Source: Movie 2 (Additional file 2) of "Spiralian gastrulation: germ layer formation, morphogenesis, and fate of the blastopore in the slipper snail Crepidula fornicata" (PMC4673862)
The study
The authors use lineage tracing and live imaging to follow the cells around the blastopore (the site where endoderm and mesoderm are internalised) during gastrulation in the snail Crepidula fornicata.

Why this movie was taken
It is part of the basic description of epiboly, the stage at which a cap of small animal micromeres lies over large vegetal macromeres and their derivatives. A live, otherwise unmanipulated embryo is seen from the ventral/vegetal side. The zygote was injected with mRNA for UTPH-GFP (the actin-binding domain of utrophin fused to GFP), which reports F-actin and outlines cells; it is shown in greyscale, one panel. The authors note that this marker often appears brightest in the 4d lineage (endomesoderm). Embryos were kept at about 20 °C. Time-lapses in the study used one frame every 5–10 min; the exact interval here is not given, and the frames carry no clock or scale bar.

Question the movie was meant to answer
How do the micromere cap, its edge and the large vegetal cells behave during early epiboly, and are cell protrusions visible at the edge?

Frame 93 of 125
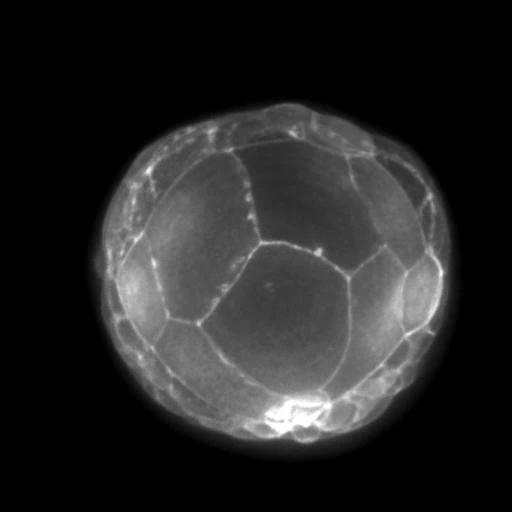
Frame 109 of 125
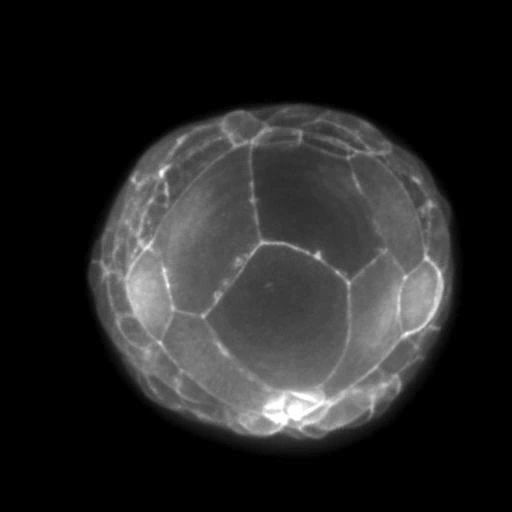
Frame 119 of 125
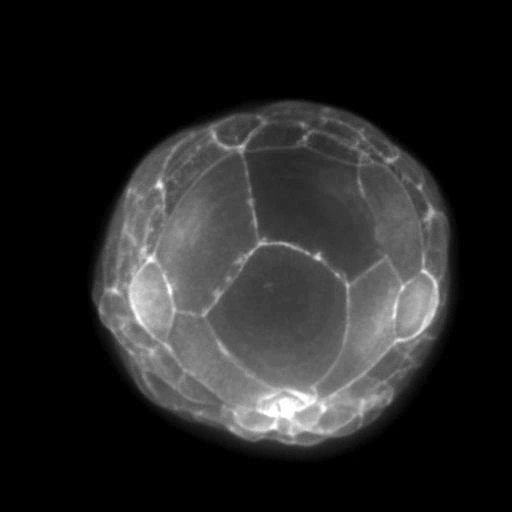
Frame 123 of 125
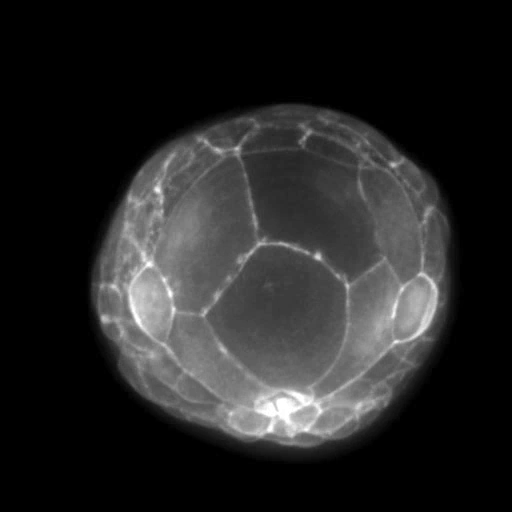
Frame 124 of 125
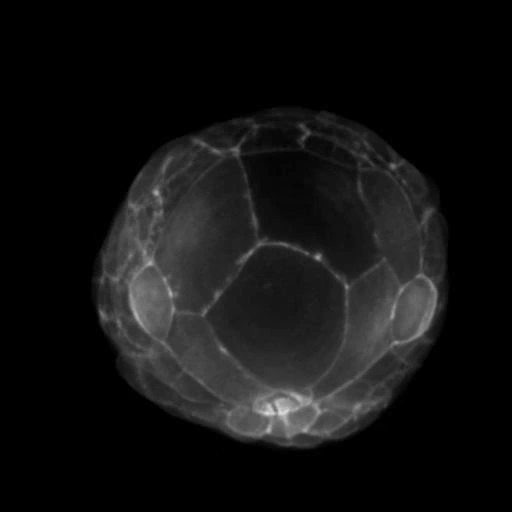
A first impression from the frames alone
A bilateral pair of flank cells rounds into ovals and gains strong F-actin borders while most of the cap edge stays thinly outlined. Both cells start as angular strips and end as smooth ovals with raised diffuse signal. On one, the outer border against the rim becomes a thick F-actin band and the macromere-facing border also strengthens. On the other, the macromere-facing border brightens late. Inference: these may be paired vegetal cells contracting or losing adhesion before internalisation, or points where the cap grips and squeezes vegetal cells. Greater exposure of obliquely viewed membrane could contribute to the thick band. The symmetry and shape change argue against a purely random event.

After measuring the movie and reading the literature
Flank cells become actin-rimmed ovals during snail epiboly
As a sheet of small cells advances over a slipper-snail embryo's yolky cells, one exposed cell on each flank appears as an oval with a bright actin outline in two embryos, but clear shrinkage was measured in only two of the four cells and its cause is untested.

The tests that would name a mechanism (optical sections, myosin, recoil, lineage labels) could not be run. What follows is about visible shape and brightness.

During snail epiboly a cap of small cells creeps over large yolky cells. The first reader saw one exposed cell on each flank turn into a bright-rimmed oval. The ovals are real, but the change is much less symmetrical than described. Across the four flank cells measured in two embryos, exposed area clearly falls in two, both on the left.

In this movie the left cell loses half its visible area between frames 55 and 123, and its length-to-width ratio falls from 2.6 to 1.9. Its cap-facing border gains contrast from 30 to 64, and its macromere-facing border steps up between frames 100 and 112. A macromere-macromere contact stays steady, so this is not a general brightness change. The right cell loses only 11% after frame 86. Its thick outer border is already bright by eye around frame 55, at the embryo's limb, and weakens slightly from 86 onwards. The diffuse glow is not special: a neighbouring macromere rises as much as the left oval. The lower-right cap rim equals the left oval's outer border at frame 112.

Other embryos support the rim more than the shrinkage. Movie 3 shows rimmed ovals on both flanks. Its left cell shrinks early, then levels off; its right cell does not shrink; borders of both gain contrast. Movie 6 shows a rimmed oval clearly on the left, with an undivided nucleus, and a thick band on a macromere too. So both-sided ovals were seen in two of three actin-labelled embryos.

By position the pair is probably 4a and 4c (Fig. 1d), but this embryo shows eight vegetal cells where the map shows seven. The left patch is lost mainly from its cap side, as covering by the cap predicts. Contraction could look alike in a projected stack. Covering with some local actin is the more economical reading, though the right-hand cells fit it poorly.

Figure 2f-g and S2 display the ovals without marking them. The text I read reports the cap advancing over fourth-quartet cells but not their shape or rim; I did not read all of it. In C. elegans, neighbours extend over contractile endoderm cells, a related known case. What is left as new is a small, undescribed detail of a described process, with its cause open.

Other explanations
1. Active contraction or loss of adhesion in the pair (about 15-20%). For: the left cell here shrinks as two borders brighten; the left cell of Movie 3 falls from 1993 to 1315 px (frames 60-120) as contrast rises from 7 to 21. Against: clear shrinkage in only 2 of 4 cells; the right outer border here falls; Movie 3's left area is flat from frame 80 to 120 and goes back to 1627 at 127; no myosin, depth or recoil data.

2. Viewing geometry or overlapping cap membrane (about 15%). For: the right border is bright at the limb; the display is a projected stack; diffuse signal also rises in a neighbour. Against: the right border stays at about 80 after cap cells appear outside it, and the left border gains contrast while moving away from the limb.

3. The cap gripping or squeezing these cells (about 5%). For: the band lies at the rim. Against: the macromere-facing side brightens as well.

4. Mitotic rounding: unlikely; no division of the ovals is seen here, and nuclei are undivided in Movie 6.

5. Bleaching or gain drift: rejected up to frame 123 by the steady control contact; saturation is negligible in frames 86-112 but not at 123.

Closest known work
Nearest: PMC4673862 (source, opened). Same: the ovals are visible in Fig. 2f-g and the text reports the cap covering 4q cells. Left as new: only the cell-level description and measurement of the ovals and their rims.

PMC3583717 (opened in passages): C. elegans endoderm, whose apical contractile flow accompanies neighbours extending over it, with F-actin and myosin at the tips of the extensions. Same: surface cells are covered and internalised. Differs: myosin imaged and fates perturbed; no lasting rim around a snail cell.

PMC5603038 and PMC3724503 (opened in passages): Crepidula first-quartet and 4d lineages. They give the birth of 4a-4c; no oval or rim in the passages returned.

PMC12912265 (abstract only): zebrafish circumferential yolk-cell band, not two discrete cells.

Seven searches in all gave nothing closer.

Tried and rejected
Watershed of seeded cells leaked into the cap for the left oval before about frame 105; replaced by traced borders between hand-picked vertices. Right-cell area outlines at frames 55 and 70 collapsed onto the limb and were discarded; the outer-border trace itself followed the edge there.

Movie 3 ray tracing misses the pointed ends and hugs the inner side of the rim, so areas and aspect ratios are approximate. Its left area is flat after frame 80 and rises at 127, its left aspect ratio rises, and its right area rises; all go against simple bilateral shrinkage.

Movie 6 was judged by eye because nuclear signal appears in the green channel. Whether the cells continue under the cap could not be read. In Movie 6 the right-hand macromere also gains a thick band, so the rim is not exclusive to the pair.

